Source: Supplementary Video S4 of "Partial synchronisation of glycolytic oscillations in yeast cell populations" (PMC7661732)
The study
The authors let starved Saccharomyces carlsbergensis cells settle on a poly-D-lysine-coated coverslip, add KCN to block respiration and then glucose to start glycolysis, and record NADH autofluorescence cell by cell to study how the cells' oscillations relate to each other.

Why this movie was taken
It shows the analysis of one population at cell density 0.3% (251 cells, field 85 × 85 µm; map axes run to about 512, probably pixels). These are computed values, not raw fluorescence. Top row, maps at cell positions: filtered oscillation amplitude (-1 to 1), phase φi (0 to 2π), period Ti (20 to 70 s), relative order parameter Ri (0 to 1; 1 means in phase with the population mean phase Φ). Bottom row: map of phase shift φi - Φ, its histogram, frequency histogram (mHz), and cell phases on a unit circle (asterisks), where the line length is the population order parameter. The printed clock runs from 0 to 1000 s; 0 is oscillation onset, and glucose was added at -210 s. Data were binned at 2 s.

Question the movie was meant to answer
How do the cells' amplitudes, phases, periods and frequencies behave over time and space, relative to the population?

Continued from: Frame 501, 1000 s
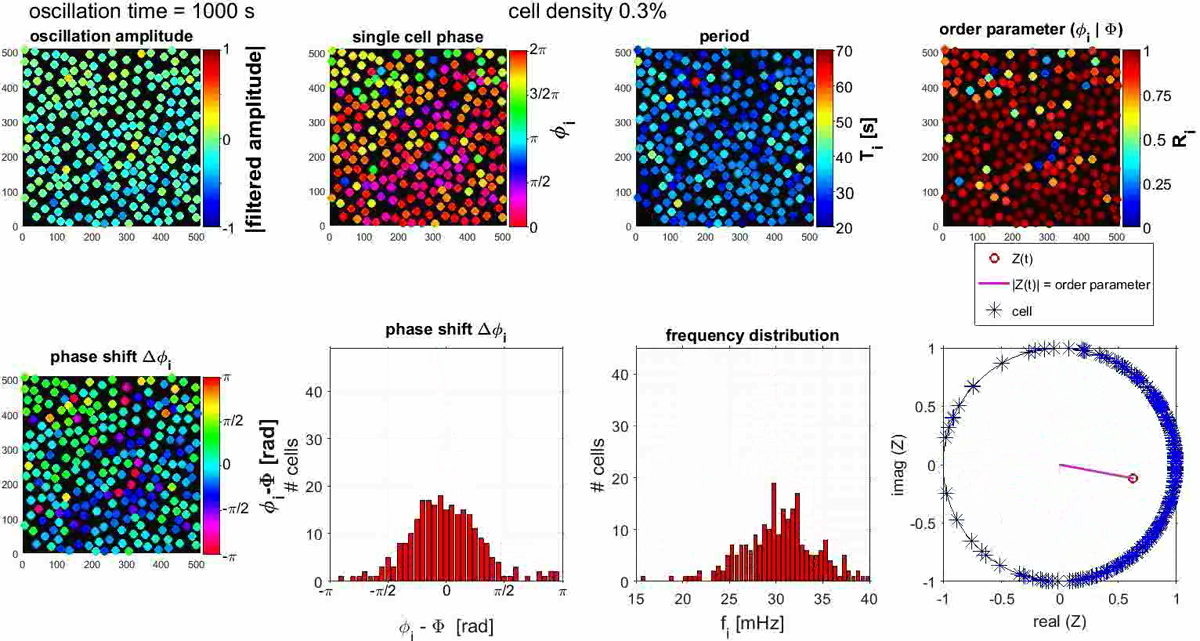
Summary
Each yeast cell is a glycolytic oscillator. Phosphofructokinase feedback makes flux surge and stall, and NADH follows. Cyanide blocks respiratory NADH use and binds acetaldehyde, the messenger known from other work to couple yeast cells (PMC4371117). At 0 s the 251 cells were rhythmic but scattered in phase (order parameter about 0.15, peak near 28 mHz). Their pace dipped to 25-26 mHz by 116 s, then recovered. Partial synchrony grew to 0.27 at 180 s and about 0.4 by 340 s, then fell to 0.14-0.2 between about 470 and 520 s, because one half of the field lost its order while the other kept it. From 530 s the halves realigned, and order climbed to about 0.83 by 788 s. It loosened after about 866 s, ending near 0.65. Individual NADH swings peaked near 70-150 s (about 0.83) and then faded throughout, to 0.4 near 740 s and 0.16 at the end, so synchrony was built by ever weaker oscillations. Weak coupling, probably by acetaldehyde, balanced against differences in natural pace fits this course, but falling glycolytic flux is only inferred.

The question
The movie answers descriptively, and fairly clearly for phase. Cells go from phases all round the circle (0 s), through weak order (180 s) and a regional slump (524 s), to a tight cluster (816 s), then loosen (1000 s). Typical frequency rises from 25-26 mHz at 116 s to about 29 mHz at 524-816 s and 29-32 mHz at the end, but its spread does not narrow lastingly. Single-cell amplitudes decline from before 200 s onward; the collective swing instead follows alignment, peaking near 700-740 s. Spatially, one half leads by up to a quarter cycle near 560 s, the lead vanishes by about 820 s, and the other half leads by about a tenth of a cycle at the end, without a clearly resolved wave. Ri reports each cell's momentary closeness to the mean phase but saturates, so about 40% of randomly phased cells would still exceed 0.8. The cause of synchrony is not answered.

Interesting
Synchrony rises while swings fade. Order grows from 0.2 to 0.83 as the typical cell's swing falls from about 0.5 to 0.3. The paper's 0.1% population behaves alike, reaching order near 0.57 only after its swings had shrunk from 0.7 to 0.4. Smaller cycles may be easier to shift in phase, or falling flux may alter both. I am sure of the decline, unsure of the link. Raw NADH traces and constant glucose perfusion would test it.

Synchrony fails and returns, half by half. Between 356 and 468 s order in one half dropped from about 0.3 to 0.05 while the other held 0.40-0.46. Drift in pace could explain the loss. Carrying each cell's 300-450 s pace forward predicts order of only about 0.1 at 800 s, against 0.83 seen, so fixed pace differences do not explain the return; cells change pace, though, so this is not decisive. Repeat runs, acetaldehyde pulses or trapping, and surrogate data with uncoupled oscillators would separate these.

The leading region swaps. The half that held together leads until about 760 s, then lags after about 840 s, when it also loses order first. A fixed pacemaker would not do this; slow shifts in local glucose, cyanide or acetaldehyde could. The reversal is fairly certain, though small; a wave is not. Varying flow direction or mixing, and mapping delay against cell spacing, would test it.

